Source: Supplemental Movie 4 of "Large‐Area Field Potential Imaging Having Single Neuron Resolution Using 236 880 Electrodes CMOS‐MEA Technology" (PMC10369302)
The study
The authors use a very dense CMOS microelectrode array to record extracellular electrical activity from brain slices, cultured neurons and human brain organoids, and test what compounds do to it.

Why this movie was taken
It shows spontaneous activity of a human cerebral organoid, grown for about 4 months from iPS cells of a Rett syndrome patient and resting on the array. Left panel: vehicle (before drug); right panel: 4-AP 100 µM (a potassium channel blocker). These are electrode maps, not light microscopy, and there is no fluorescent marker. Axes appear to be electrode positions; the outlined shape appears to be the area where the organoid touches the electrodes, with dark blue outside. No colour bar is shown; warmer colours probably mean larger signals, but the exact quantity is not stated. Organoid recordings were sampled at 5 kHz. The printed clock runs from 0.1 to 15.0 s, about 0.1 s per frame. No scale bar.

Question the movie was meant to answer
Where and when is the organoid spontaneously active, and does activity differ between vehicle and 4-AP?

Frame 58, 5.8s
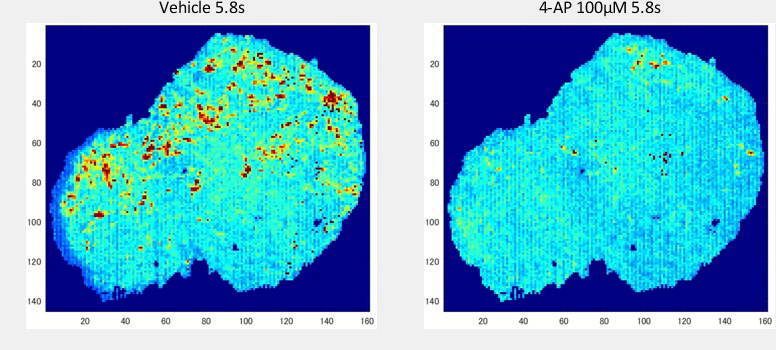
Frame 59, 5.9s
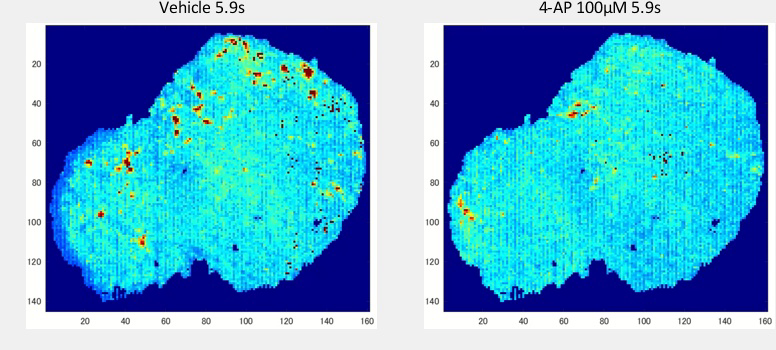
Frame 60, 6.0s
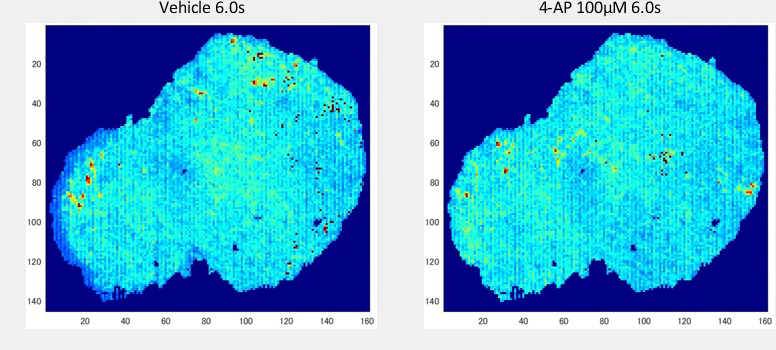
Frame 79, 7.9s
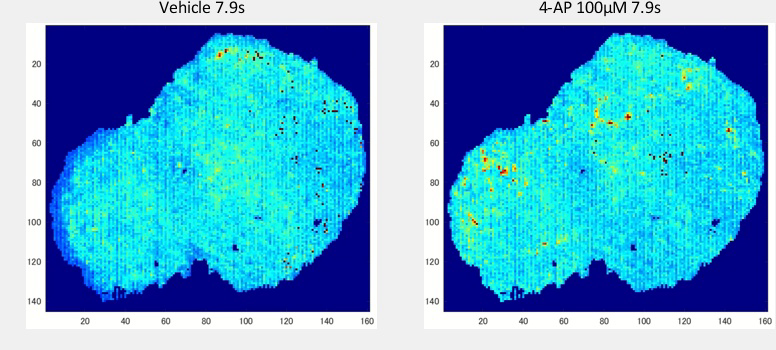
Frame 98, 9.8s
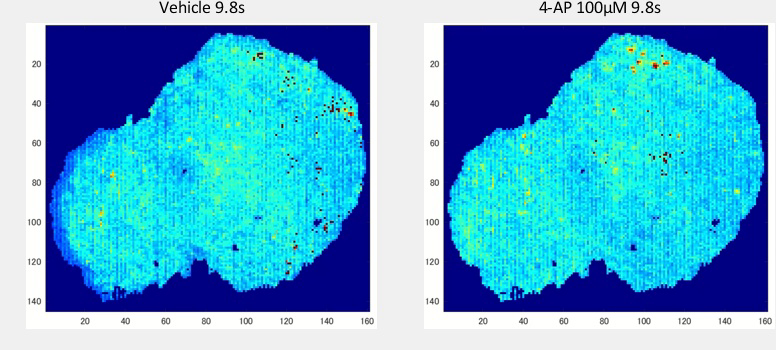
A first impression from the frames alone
The pole rhythm speeds up after the largest burst, then is no longer seen regularly after the next burst. Seen (from my notes; 8.1 s is clear in the sheet): after the 5.8 s burst the pole streak appears at 6.3, 7.2, 8.1, 8.9 and 9.6 s, so its intervals shorten from about 0.9 to 0.7 s. The run ends around the small 9.5 s burst. Established: slow after-hyperpolarisation and Na/K-pump currents can follow intense firing and decay over seconds, which would let a pacing neuron accelerate. Inference: the large burst may leave a decaying brake on this cell, so its intervals would report network recovery. With only four intervals at 0.1 s resolution, the trend may be chance.

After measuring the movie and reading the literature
Pole site's speed-up after burst: not demonstrated
A streak of electrical activity at the top of a human brain organoid reappeared five times at slightly shrinking gaps after one big burst, but four gaps from one run, extra flashes and changing streak shapes mean the speed-up cannot be told from chance or from several cells sharing the spot.

The claim needs spike sorting, alignment to many bursts and drug tests. None can be run on this movie. The substitutes I could run did not support it: a run of pole flashes follows 1 of 5 vehicle bursts, and under 4-AP the intervals at this site do not lengthen after busier seconds (rho -0.14, p 0.47).

The flashes themselves are real. All 5 of 5 stand far above background at 6.3, 7.2, 8.1, 8.9 and 9.6 s, with gaps of 0.9, 0.9, 0.8 and 0.7 s. Nearby tissue is quiet then, and no adjacent frames are duplicates.

The rhythm is less tidy than described. A weaker, partial streak occurs at 7.9 s and a full one at 10.0 s, after the burst said to end the run. Counting every event breaks the steady shortening; counting only stronger events restores it. Nothing then follows until 14.3 s, so the loss of regularity is correct.

It is uncertain that one cell makes all the flashes. Bright blobs sit at shifted places along the streak: 6.3 resembles 9.6 s, 7.2 resembles 8.9 s, and 10.0 resembles 14.7 s. Control sites also vary, so this is suggestive only.

Even for one cell, four gaps prove little. Independent gaps give such a run in 6-11% of simulations; a clock with 5% jitter or less rarely does. Under 4-AP this site's intervals vary by 19-27%, so looser timing is plausible. Against my reading, no vehicle pole ROI shows a lengthening run, and the 4-AP trace has 3-4 shortening runs to one lengthening; elsewhere in vehicle, lengthening appeared in 4 of 11 ROIs, but three of these adjoin.

A decaying brake should also make the first delay longest. Instead a streak comes 0.5 s after the 5.8 s peak and 0.4 s after the 14.3 s burst, though burst-frame flashes may be other cells.

The paper reports totals, active electrodes and synchrony, not intervals at one site; all of Figure 11 and the supplement were viewed. The movie probably covers about 30.7-45.7 s of the 153.6 s recording (inference). The nearest opened paper shows burst-dependent latency changes with recovery in rat cultures. 

Conclusion: real flashes at one site in one organoid, a shortening seen once and not separable from chance, and an untested mechanism. Sorting spikes in the full recording would settle it.

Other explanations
1. Decaying after-hyperpolarisation or Na/K-pump brake in one pacing cell (~5%). FOR: 0.9 to 0.7 s after the largest burst; such currents are established physiology. AGAINST: 1 of 5 bursts only; first streak comes 0.5 s after the burst peak at 5.8 s (0.4 s after the 5.9 s flash) and 14.7 s comes 0.4 s after 14.3 s, whereas a decaying brake predicts the longest delay first; the 4-AP substitute test was null. The burst-frame flashes may be other units, so not a clean refutation.
2. Rising excitability before the 9.5 s burst (~10%). FOR: gaps are shortest around it. AGAINST: 0 of 4 other bursts have such a lead-up at the pole. Untested mechanism.
3. Several units sharing the streak (~55% that more than one contributes; overlaps with the best explanation). FOR: three footprint pairs, shifted blobs. AGAINST: control-site correlations overlap the same range.
4. Display artefact (~4%). AGAINST: no adjacent duplicate frames, quiet ring, and an active patch at the pole in Fig 11A.

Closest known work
Nearest opened: PMC11555060 (passages). In cultured rat cortical networks a neuron's latency to optical stimulation jumps after a network burst, then recovers continuously. Same: burst-dependent single-neuron change with recovery. Differs: evoked latency, stimulation, 2D rat culture; there latency can lengthen or shorten.
PMC12392918 (passages): same array on organoids, network bursts, 4-AP raises firing; passages read do not treat post-burst intervals.
Not opened, abstracts only: PMC9616794, PMC4635428 (pump after-hyperpolarisation slowing later spinal output); PMC7468258 (slow AHP in layer 5 cells); PMC9474390 (HD-MEA of organoid slices).
What would be left as new: spontaneous post-burst acceleration of one organoid neuron, which this movie does not establish.

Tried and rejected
Display or repeated-frame artefact: rejected. Frames as instantaneous voltage snapshots: unlikely, since excursions in stable pixels are mostly positive (0.18% above +60, 0.03% below -60). Footprint clustering to count units: suggestive only, controls vary too. Finding the site in the Fig 11B raster: too coarse. Strict fixed-period clock: disfavoured, which alone does not support a brake. 4-AP interval against preceding activity: null. My first statement that lengthening runs elsewhere were as common as shortening ones overstated it: ROIs overlap in space, so it is a weak control.

